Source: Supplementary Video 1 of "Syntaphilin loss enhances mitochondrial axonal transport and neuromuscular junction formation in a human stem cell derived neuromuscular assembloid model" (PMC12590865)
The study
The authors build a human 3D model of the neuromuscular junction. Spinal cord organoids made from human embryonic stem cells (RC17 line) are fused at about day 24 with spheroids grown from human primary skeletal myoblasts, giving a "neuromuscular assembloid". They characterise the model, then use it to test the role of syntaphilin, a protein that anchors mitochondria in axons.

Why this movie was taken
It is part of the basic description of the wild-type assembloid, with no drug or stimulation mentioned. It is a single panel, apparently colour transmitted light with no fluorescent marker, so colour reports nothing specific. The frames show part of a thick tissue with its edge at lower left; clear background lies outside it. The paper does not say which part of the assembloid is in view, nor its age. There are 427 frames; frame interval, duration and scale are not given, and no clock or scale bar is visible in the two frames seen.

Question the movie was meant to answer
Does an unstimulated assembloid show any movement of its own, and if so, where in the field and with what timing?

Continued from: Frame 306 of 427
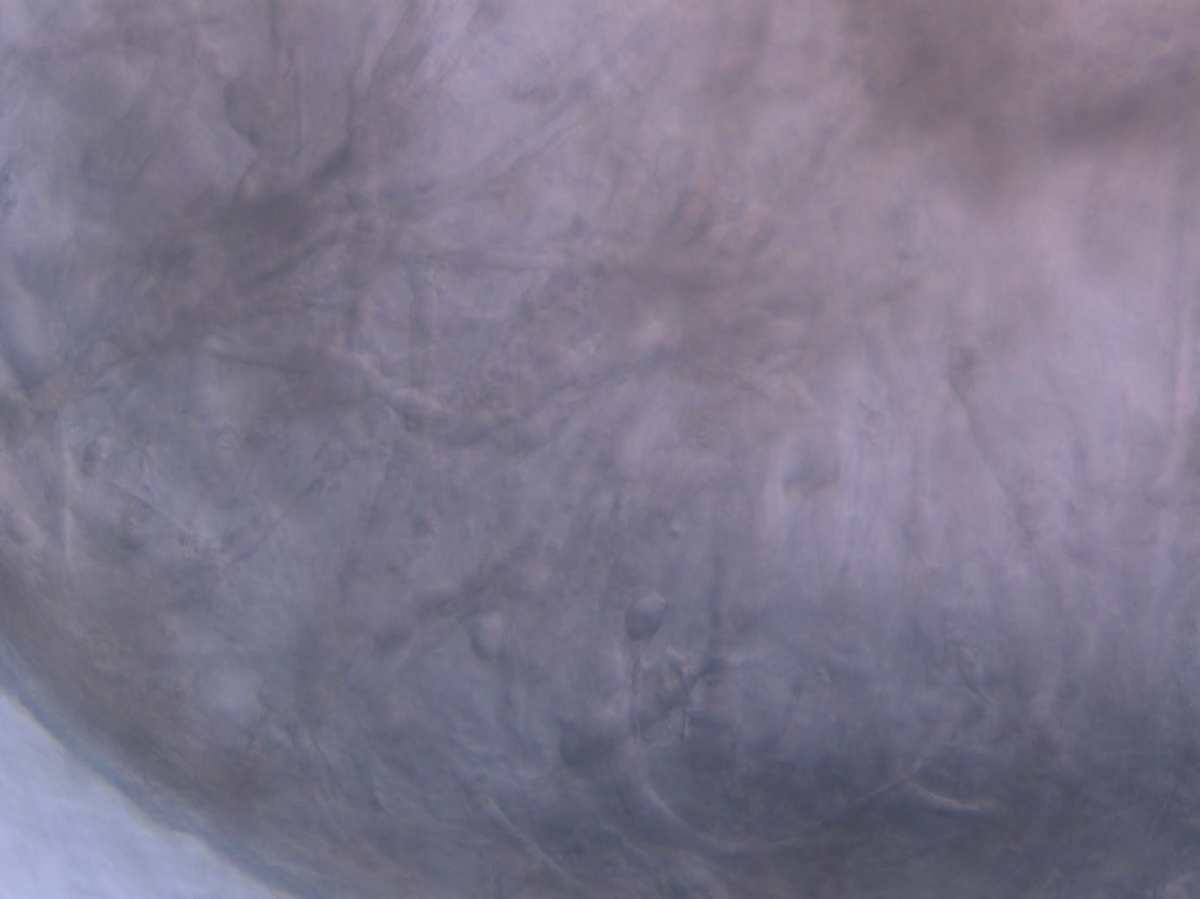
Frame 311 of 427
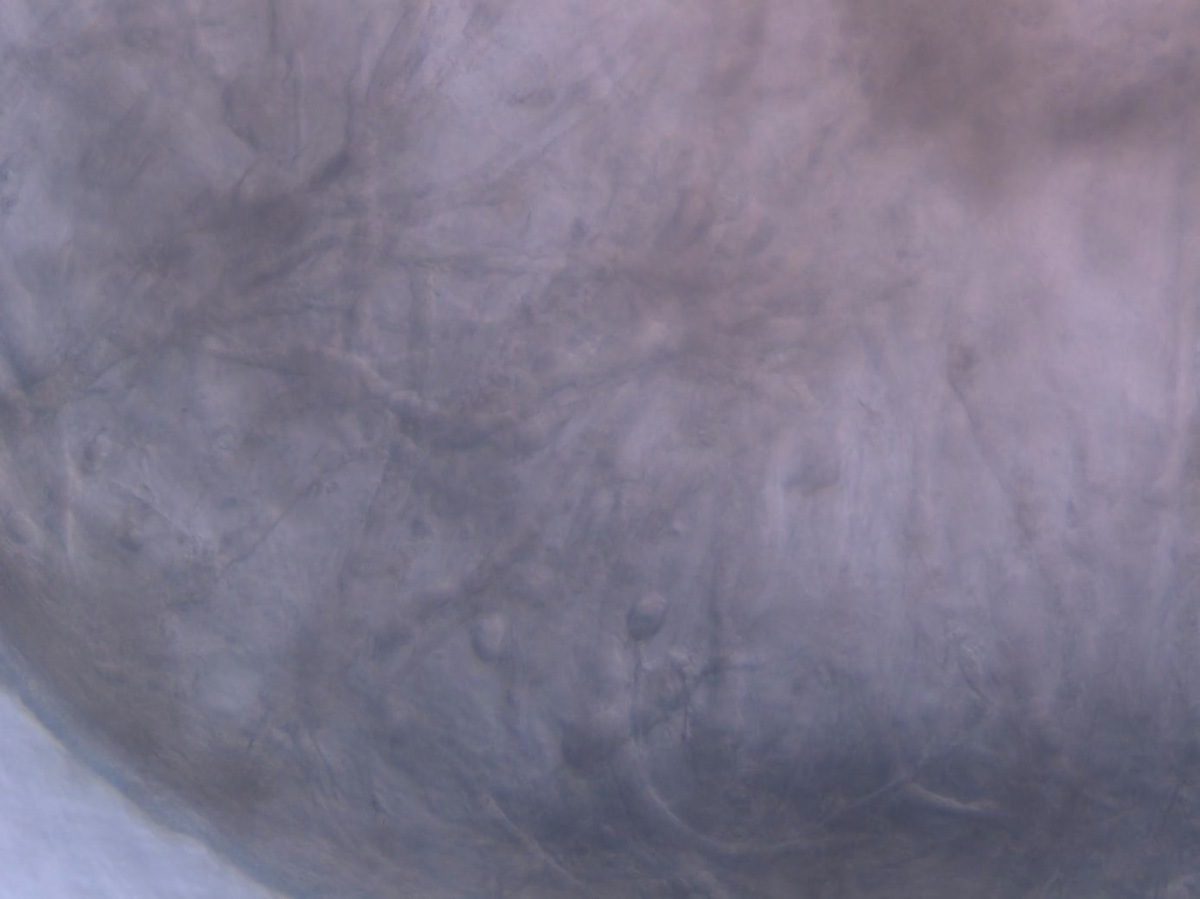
The tissue stays contracted, and local activity appears on top of the held shortening. Overall displacement peaks near frame 307, falls by about a quarter by 309 and recovers a little by 311. The patch just rimward of the bright tip of the convergence darkens at 308, is lighter at 309 and is dark again at 311. The oval cell below the stalked cell remains lost, and the rim remains shifted.

The fluctuations suggest an incompletely fused contraction: muscle activation arrives in repeated volleys, and some fibre groups partly relax between them while the tissue as a whole stays short. The patch probably holds one such group, since it also darkened for single frames while the tissue was at rest. Its darkening most likely reflects fibres thickening or tilting out of plane, which is an inference from contrast. The gradual loss from the peak could come from fatigue, fewer active fibres or yielding matrix.

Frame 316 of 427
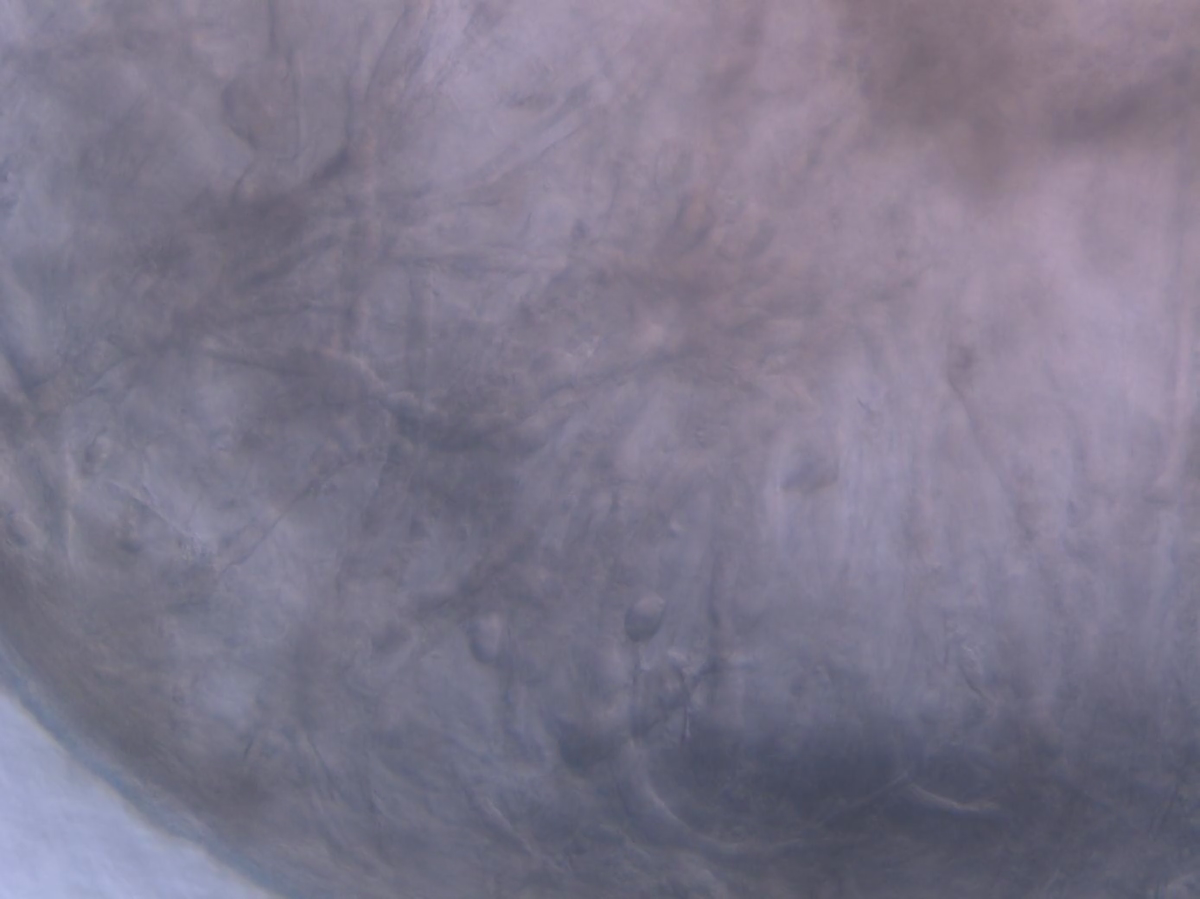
The contraction is still held but is weakening slowly. By frame 316 the tissue keeps about three quarters of its peak displacement. The bright tip of the convergence has given back more than the long fibres near the dense mass, which hold nearly all of theirs, so different fibre groups are letting go at different rates. The patch rimward of the convergence is strongly dark at 316, while the stalked cell and the rim drift back only slightly.

A slow, uneven decline during maintained activation would fit some myotubes dropping out as a neural burst wanes, fatigue of individual fibres or compliant matrix yielding under steady load. The fibres that still hold must remain active, because the elastic tissue would otherwise recoil within a few frames, as it did after the first contraction. The patch's changing contrast probably means that fibres there are still shifting, though it does not measure their force.

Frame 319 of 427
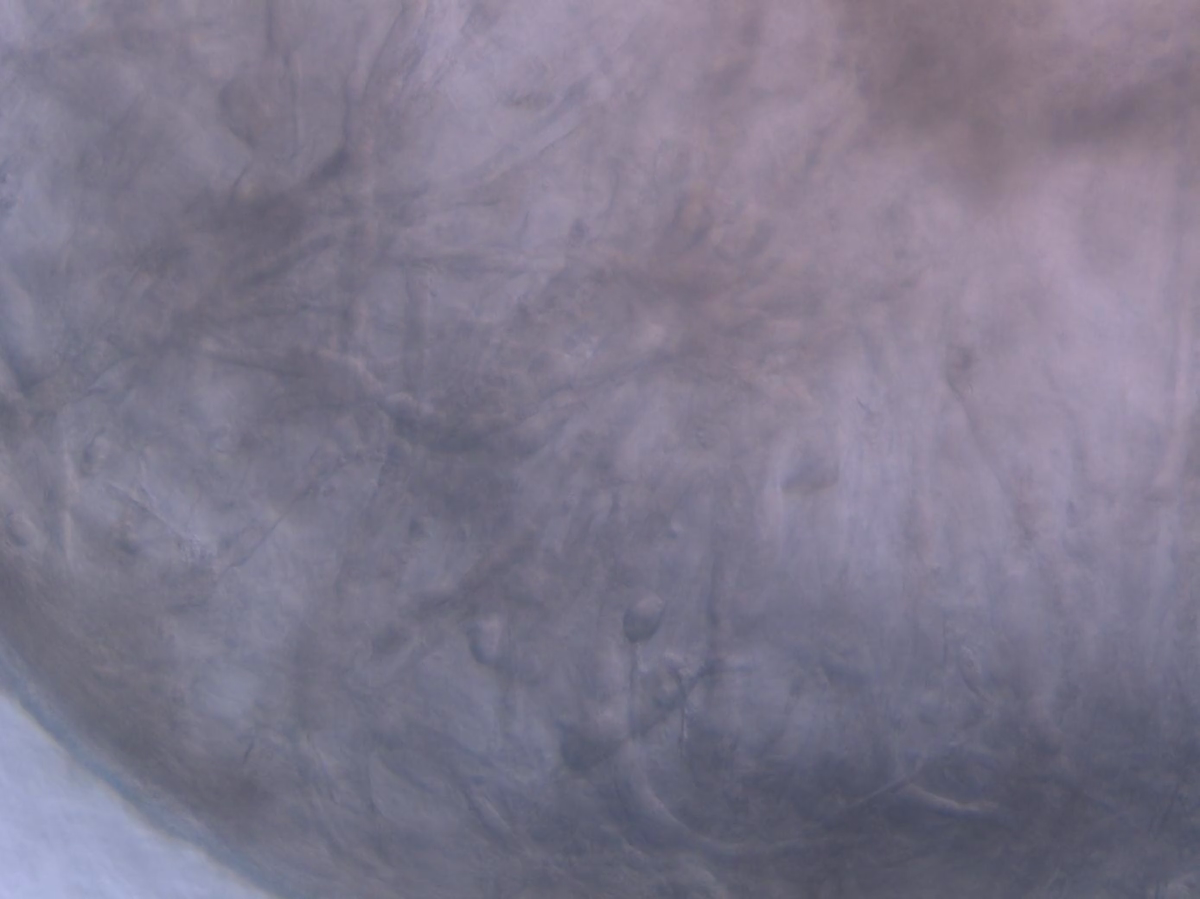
The tissue continues to lose tension gradually while still contracted, with displacement down to about three fifths of its peak by frame 319. The layer around the stalked rounded cell shows this best: part of the oval outline lost at frame 303 re-emerges below it as the layer slides back toward its resting depth. The bright tip of the convergence also relaxes further, whereas the long fibres near the dense mass remain strongly pulled. The patch rimward of the convergence is darkest at 317 and 318, then lightens.

Relaxation is therefore uneven, with the region around the bright tip letting go before the long fibres. Probably some myotube groups have stopped being activated while others continue, and the matrix recoils only where the load has gone. That would fit a burst losing participants before it ends. Regional differences in muscle fatigue would give a similar picture.

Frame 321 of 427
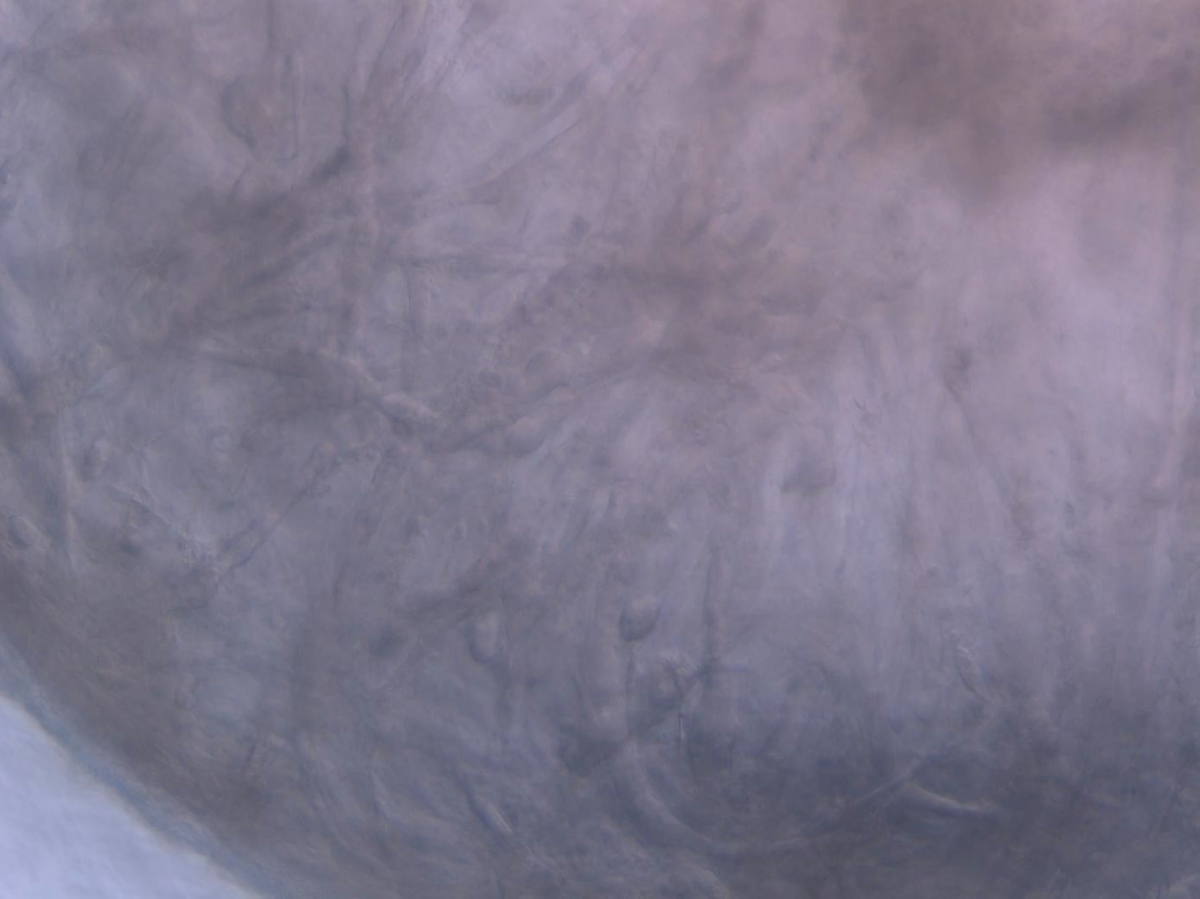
The second contraction ends here with a sudden release. At frame 320 the tissue still holds about two thirds of its peak displacement, and in the single step to 321 most of that disappears. The long fibres near the dense mass spring back and the tissue between them and the bright tip of the convergence lengthens again. The rim returns, and the oval cell below the stalked cell regains almost its resting appearance.

This repeats the end of the first contraction: a slow decline, then a fast, tissue-wide recoil. The contraction lasted about 18 frames, against about 16 for the first. Fibres that were still pulling must have stopped nearly together, which would fit the end of a shared neural burst better than separate fatigue of each group. Calcium uptake and crossbridge detachment then let the stretched matrix restore the resting shape. Switching off of a common muscle depolarisation remains an alternative.

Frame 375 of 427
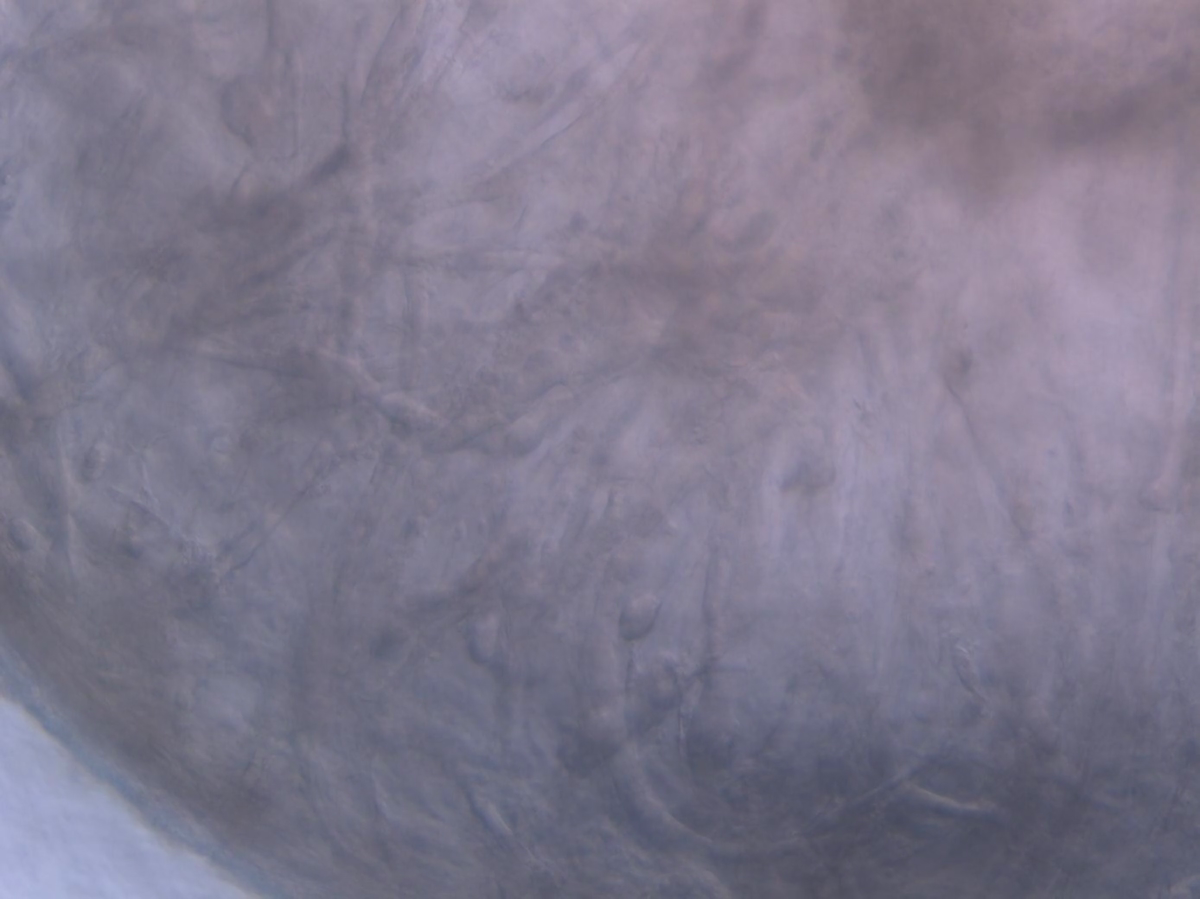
The tissue returns fully to rest, falls quiet, and then begins to twitch locally again. A small residue of the contraction fades over the first several frames. Until about frame 345 hardly anything moves, apart from a weak pull in the long fibres near the dense mass around 336. From about 348 these fibres twitch repeatedly. The upright fibre near the rim jumps inward at 353 to 355 and again at 373, each time springing back, and the rim is pulled now and then from 359. The stalked cell and the layer around it stay at their resting positions.

The sequence repeats what followed the first contraction: silence, then scattered twitches that become more frequent. A period of reduced excitability after each large contraction would explain it, either in the spinal network after a burst or in the muscle after prolonged activity. The twitching groups are the same as before, so the contraction has not visibly damaged or rearranged them.

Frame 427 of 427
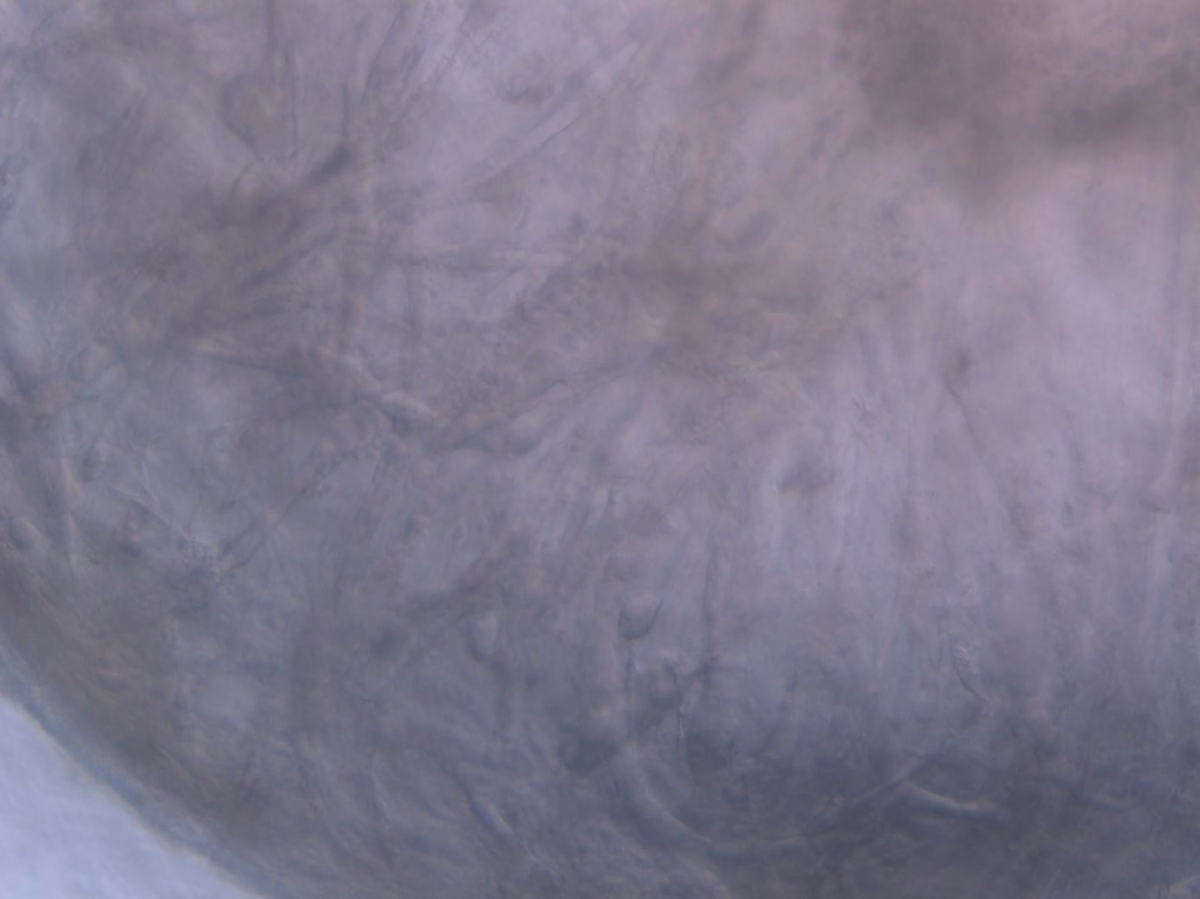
Local twitching builds to a high rate by the end of the recording, with some part of the tissue displaced in more than four fifths of these frames, but no third whole-tissue contraction occurs. The upright fibre near the rim jumps inward by about a seventh of a cell width at 405. The rim and its neighbouring cells twitch often after about frame 396, and the long fibres near the dense mass pull repeatedly. In the last frame the tissue is between twitches and close to its resting arrangement.

Over the whole movie, the assembloid moves by itself on two scales: brief local twitches of separate fibre groups, and two held contractions of almost the entire field, at 117 to 132 and 303 to 320. Each contraction follows a period of increasing twitching and is followed by silence. Spinal network bursts acting through neuromuscular junctions are a likely cause, but nothing recorded here reports neural firing; blocking acetylcholine receptors would test it.

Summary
The assembloid pairs spinal tissue, which should contain motor neurons, with skeletal myoblasts that can fuse into contractile myotubes. It moves without stimulation on two scales. Small groups of fibres twitch locally, usually for one or two frames, by about a twentieth to a sixth of a cell width. Twice, at frames 117 and 303, almost the whole field contracts within one frame. Each contraction is held, with a slow sag, for 16 to 18 frames and then released within one or two frames (133–134 and 321). In both, the long fibres near the dense mass and the bright tip of the converging profiles are drawn toward each other, shortening the tissue between them by 4–5%. Afterwards the tissue recoils to its resting arrangement, so the deformation is elastic.

Local twitching builds up before each contraction and stops after it. The likely sequence is repeated activation of many myotubes, calcium release and crossbridge cycling, then calcium uptake and matrix recoil. A spinal network burst acting through neuromuscular junctions could coordinate this, but no neural signal is recorded.

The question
Yes, the unstimulated tissue moves on its own. The large contractions involve nearly the whole field; they are strongest in the long fibres near the dense mass and around the bright tip of the convergence, and weaker at the rim and the stalked cell. Their onsets are 186 frames apart. Two events cannot establish a rhythm, and no third comes in the 106 frames after the second release. Local twitches recur at the rim, at an upright fibre near it, in the long fibres near the dense mass and in a patch rimward of the convergence. Their timing is irregular. They are nearly absent in frames 2–24, 135–152 and 322–345, and present in most frames before each contraction and at the end. Opposing movements of neighbouring regions and full recovery exclude a simple focus step or sample slide. Times in seconds and sizes in micrometres cannot be given. Nerve drive is not shown by this movie. A companion recording of day-30 muscle organoids without spinal tissue shows no comparable movement, which supports a need for the spinal tissue, though it is short and imaged differently. In other human cultures curare stops spontaneous contraction [PMC10730704, PMC8346474].

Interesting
1. Activity resets after each large contraction: silence, then scattered twitches that become more frequent. The spinal network may be depressed after a burst and recover slowly, or the muscle may be temporarily less responsive. I am confident of the pattern, less of the cause, with only two cycles. Simultaneous calcium imaging of neurons and myotubes would separate these.

2. The two contractions produce nearly the same displacement pattern (correlation about 0.9), so much the same fibres are probably recruited each time. Local twitches use separate parts of this tissue, often alone. In rodent spinal cultures, blocking excitatory synapses removes bursts but leaves asynchronous firing [PMC7198714]. Such a block here might abolish the large contractions and spare the twitches, if both are neural. Curare should stop both if they depend on neuromuscular transmission.

3. The contractions are held, ripple from frame to frame, sag unevenly and end suddenly. This looks like incompletely fused tetanus ended by a shared switch-off, not a single twitch or a slow loss of tension by fatigue. Confidence is moderate, because displacement is not force. Force recording with motor neuron electrophysiology would test whether contraction length follows burst length.

